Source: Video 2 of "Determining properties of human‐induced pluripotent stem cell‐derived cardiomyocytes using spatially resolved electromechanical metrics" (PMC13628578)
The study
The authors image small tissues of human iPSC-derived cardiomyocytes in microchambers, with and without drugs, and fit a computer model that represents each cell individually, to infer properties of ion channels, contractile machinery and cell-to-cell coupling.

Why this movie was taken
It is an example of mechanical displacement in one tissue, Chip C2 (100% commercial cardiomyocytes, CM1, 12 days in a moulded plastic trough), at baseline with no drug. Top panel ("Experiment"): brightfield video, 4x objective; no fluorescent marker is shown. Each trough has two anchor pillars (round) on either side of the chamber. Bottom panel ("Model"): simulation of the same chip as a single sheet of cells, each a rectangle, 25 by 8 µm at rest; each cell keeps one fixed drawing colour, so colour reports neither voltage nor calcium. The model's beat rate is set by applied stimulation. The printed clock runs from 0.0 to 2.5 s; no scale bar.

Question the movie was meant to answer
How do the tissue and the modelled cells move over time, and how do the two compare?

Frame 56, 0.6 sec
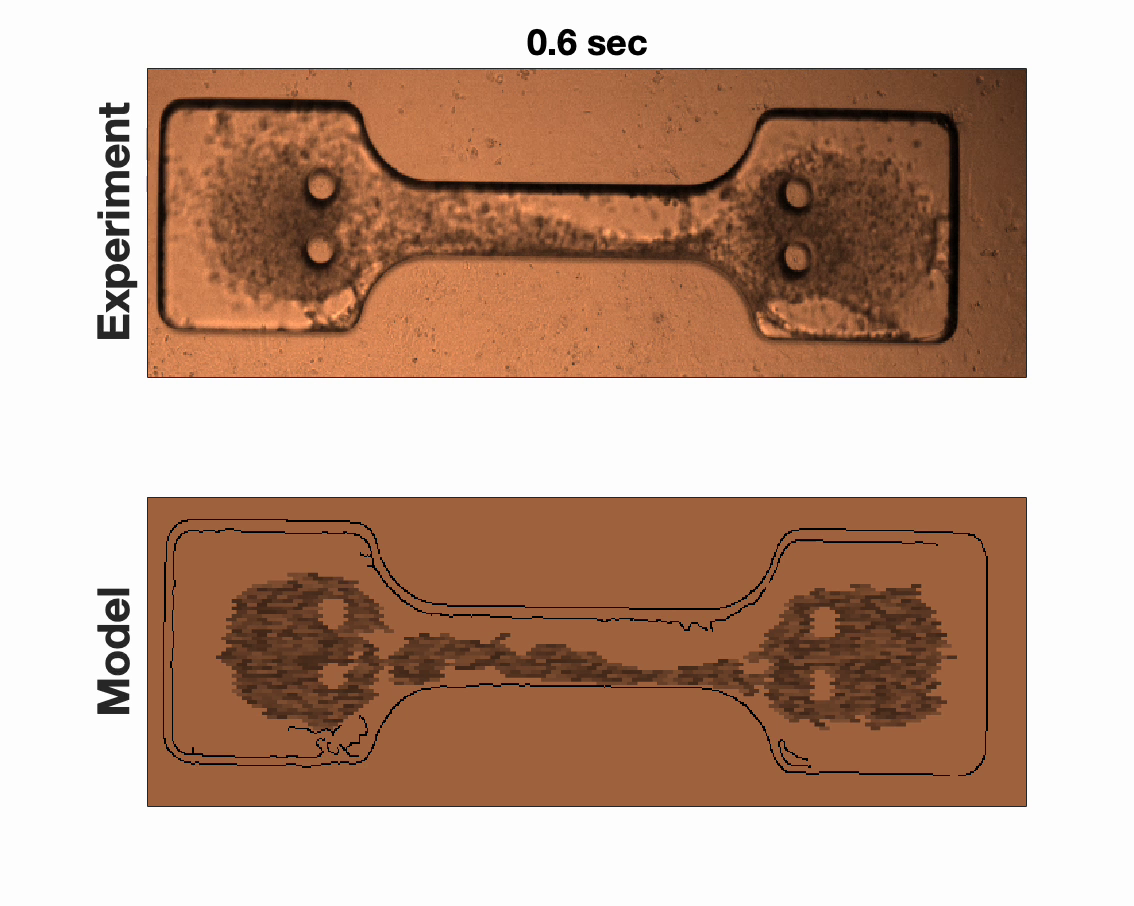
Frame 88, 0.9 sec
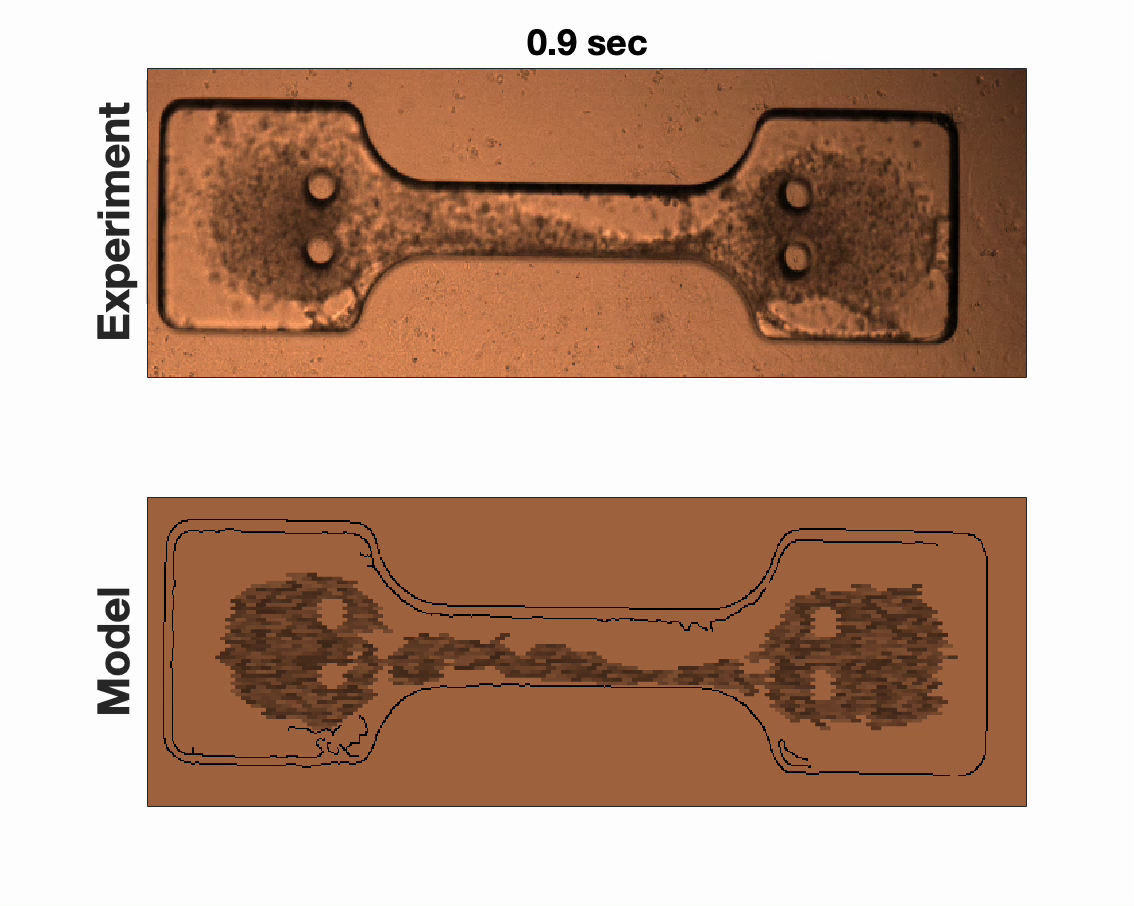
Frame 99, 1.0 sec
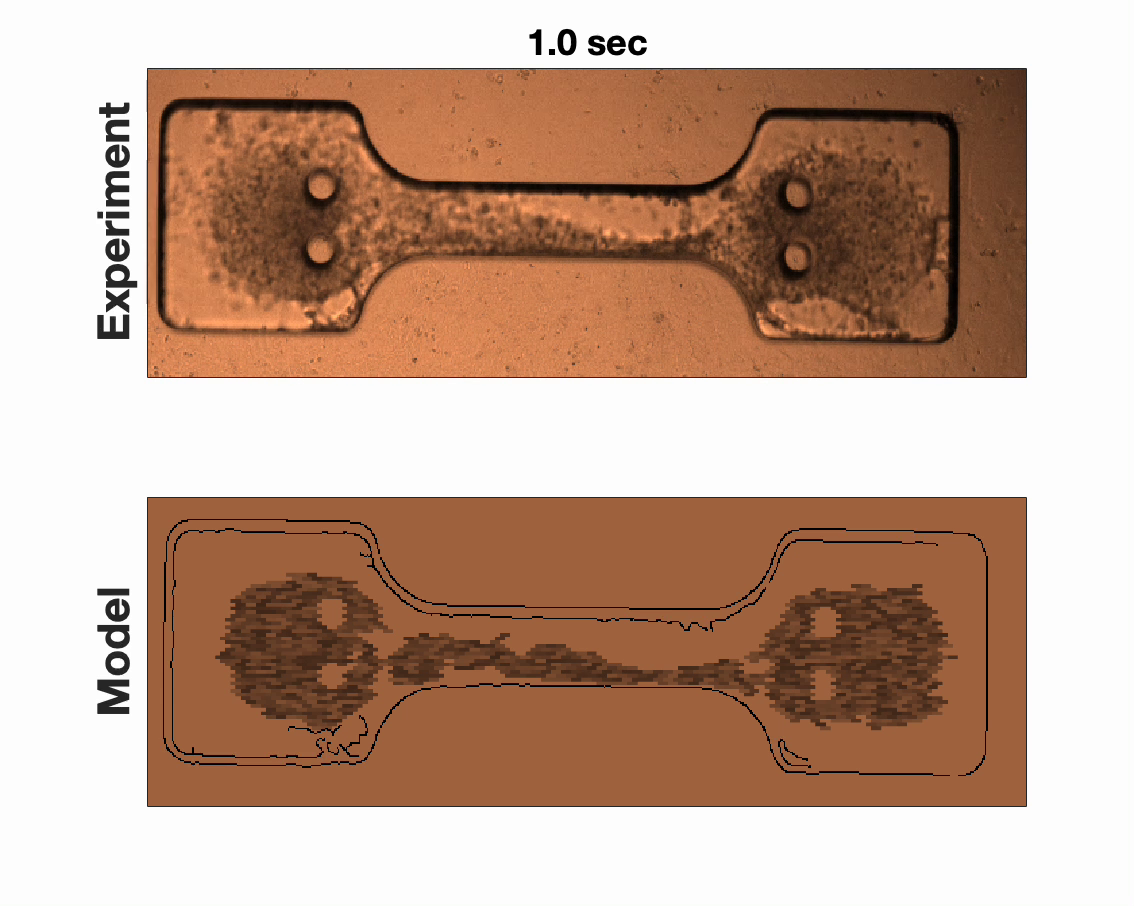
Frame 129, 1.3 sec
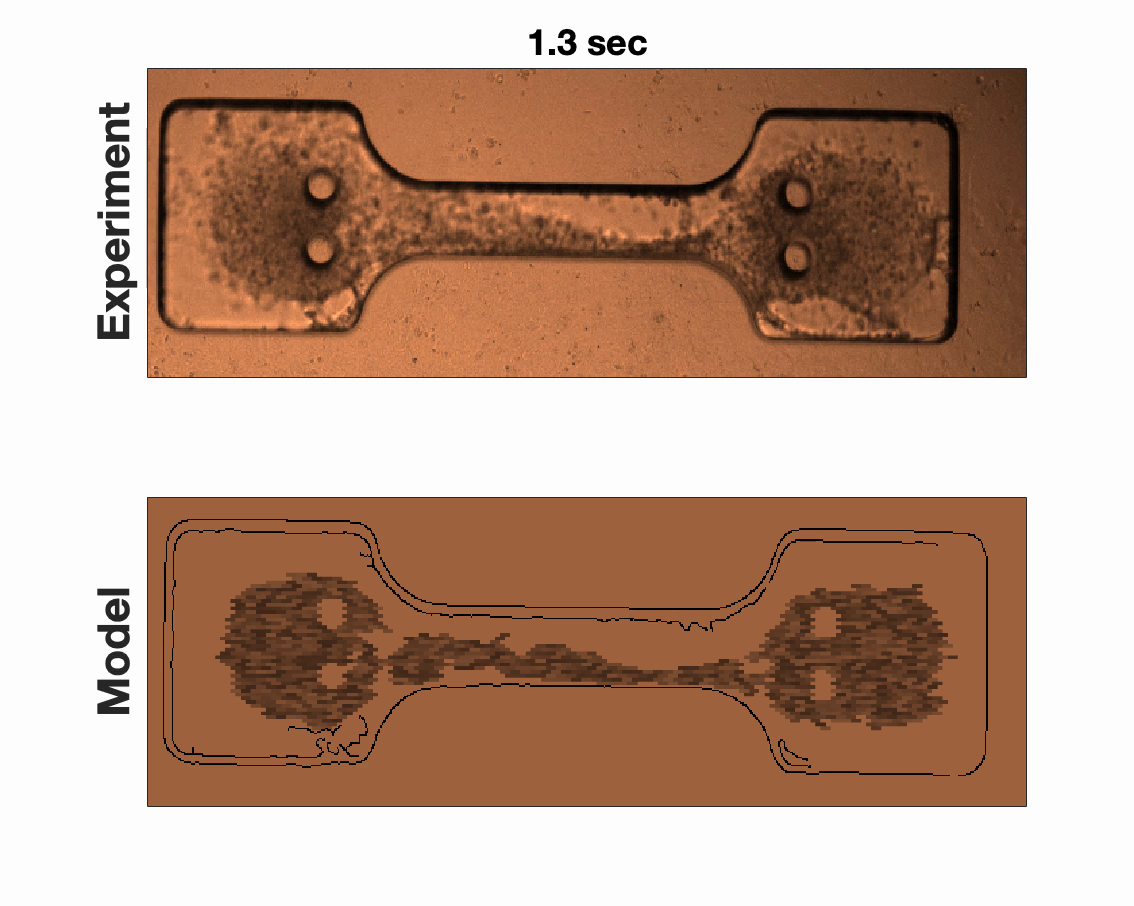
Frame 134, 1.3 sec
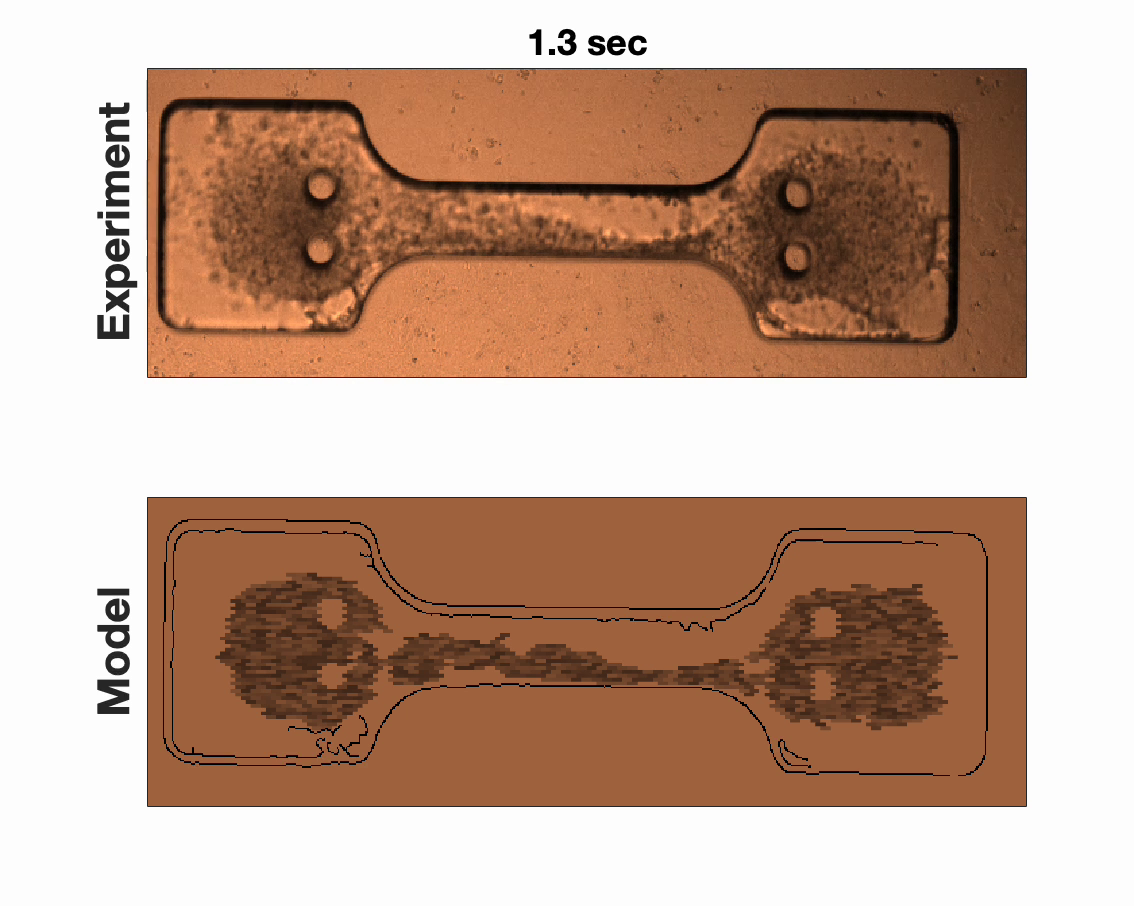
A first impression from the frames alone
The outer rims move inward and then outward past rest before settling. The stepwise notes record the near rim drawing inward, crossing its resting position near 0.4 s and peaking outward near 0.5 s, slightly farther out than it had gone in. The second beat repeats this (crossing near 1.8 s, furthest near 1.92 s), and the far rim does it more weakly. The travel is very small and hard to see by eye in the contact sheets. Simple shortening and recoil would not reverse sign. The reversal lasts over a tenth of a second and starts while other regions are still displaced, so an inertial rebound is unlikely at this scale. The tissue between the pillars barely moves, so the bridge cannot easily push the rim outward through it. Something probably pulls the rim from outside, such as late-shortening sparse cells fixed to the chamber floor or wall, or a thick mass flattens as its core relaxes. The model omits the sparser cells and depth and shows no reversal.

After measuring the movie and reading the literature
Tissue edge swings in, then outward past rest
In one lab-grown human heart tissue, in both beats filmed, the outer edge of one end mass moved inward and then outward past its resting place before settling (more weakly at the other end), possibly because the dense core lets go before the thin edge does.

What is untested comes first. This is one tissue and two beats, without force, calcium, local voltage or depth imaging, so the motion is seen but its cause is inferred.

When heart tissue contracts, its free edge should draw in and slide back to rest. Here the edge of the left end mass moves inward by up to one display pixel (roughly 2 µm), crosses its resting position during the beat, and swings about one pixel outward by frame 52 before settling near frame 62. This happens in 10 of 10 rim patches in both beats. A brightness-insensitive tracker agrees and the wall stays still. The right mass does it in 7 of 10 patches, more weakly. Bare plastic shows small beat-locked shifts, up to 0.17 pixel by cross-correlation and 0.49 in one poor optical-flow patch. That is far below most of the left signal but close to the right outward phase, so the right is supporting evidence only.

Local stretch suggests a reason. On the left, in 8 of 8 strip-beats, the inner zone shortens early and is longer than at rest at the time of greatest outward swing, while the zone outside the dense rim reaches peak shortening 13 to 26 frames after the rim itself. The inner mass is then larger in area than at rest, so it is not being squeezed sideways. The likeliest reading is that the dense part lets go first and is drawn out by an edge that shortens late. Evidence also runs the other way. A strict outward order holds in only 5 of 8 left strip-beats and not on the right. The bridge side is itself stretched at that moment, and the edge's area change is within noise, so active pulling is not shown. Flattening of a thick core and passive recoil of the edge remain open. The first reader's suggestion of sparse cells fixed to the plastic is compatible but unproven.

The passages of the paper that I read do not report this. Its displacement measure has no sign, and its C2 curve comes from the chip centre. Such a measure gives one hump for the whole chip and two for the left rim. The model shows only inward motion. The data figures could not be opened; the three image files are equation fragments.

The nearest known work, PMC9299844, found multi-peaked motion in iPSC heart-cell sheets on rigid plastic and explained it by unequal cells stretching one another. What remains is a signed, repeatable case at the edge of a pillar-anchored thick tissue: a new case of a known kind. Longer baseline recordings from several chips with calcium imaging, and removal of the sparse edge, would decide the cause.

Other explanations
1. Flattening or depth rebound of the thick mass. For: the inner mass brightens and its area rises above rest as the rim goes out. Against: merely flattening back to rest would not pass rest. Needs z-imaging. About 0.2 as sole cause; may accompany the main one.
2. Passive recoil of a pre-stretched edge: core tension briefly falls below its resting level and the edge springs outward without contracting. For: outer shortening and core stretch coincide, and active edge contraction is not shown. Against: the rim band is darkest near frame 46 and x197-212 is already well shortened by frames 43-54, as the core releases. Needs calcium or force data. About 0.2.
3. Delayed excitation of the edge. Against: zones start moving together and the paper reports near-synchronous excitation in four areas of baseline C2 (none is known to be the sparse rim). About 0.04.
4. Focus, illumination, codec or substrate artefact. For: small beat-locked shifts exist in plastic. Against, for the left: rim shifts are several times larger, of consistent direction in 10 of 10 patches, with wall still. About 0.03 for the left; about 0.15 for the weak right outward phase.
5. Inertial rebound: negligible at this scale (established physics).

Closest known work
PMC9299844 (opened): nearest. iPSC cardiomyocyte sheets on glass or plastic show multiphasic local motion despite uniform action potentials; a model of linked unequal cells on a stiff anchor shows units shortening and elongating. Same: cell type, rigid support, multi-peaked local motion, mechanical-heterogeneity explanation. Left as new: signed in-then-out motion of the edge past rest, and early-inner/late-outer shortening, in one pillar-anchored thick tissue.
PMC7511828 (opened, passages): motion vectors in sheets; maximal relaxation near the centre, authors suggest a region may be passively stretched. No rim reversal in the passages read.
PMC13574337 (opened, passages): sarcomere tug-of-war with over-extension at the end of contraction, stochastic between beats; ours repeats in 2 of 2 beats, at tissue scale.
PMC10716988 (not opened; abstract): early shortening then rebound stretch in dyssynchronous ventricles.

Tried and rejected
- Flicker and duplicated frames: background flickers (SD about 2.3 grey levels) but no frames are duplicated.
- Brightness leaking into optical flow: cross-correlation agrees.
- Tracker scaling: imposed shifts recovered.
- Whole-field drift: walls and pillars still in x; small inconsistent shifts in plastic remain unexplained.
- Sideways squeeze of the core: transverse and area strain are positive at 52.
- My own stronger claim of a stepwise outward march in both masses: narrowed, since strict order holds in 5 of 8 left strip-beats and not on the right.
- My claim that the bridge is still contracting then: dropped.
- Video 1 as a test of edge timing: failed; not counted as absence.
- Pixel autocorrelation for scale: uninformative.

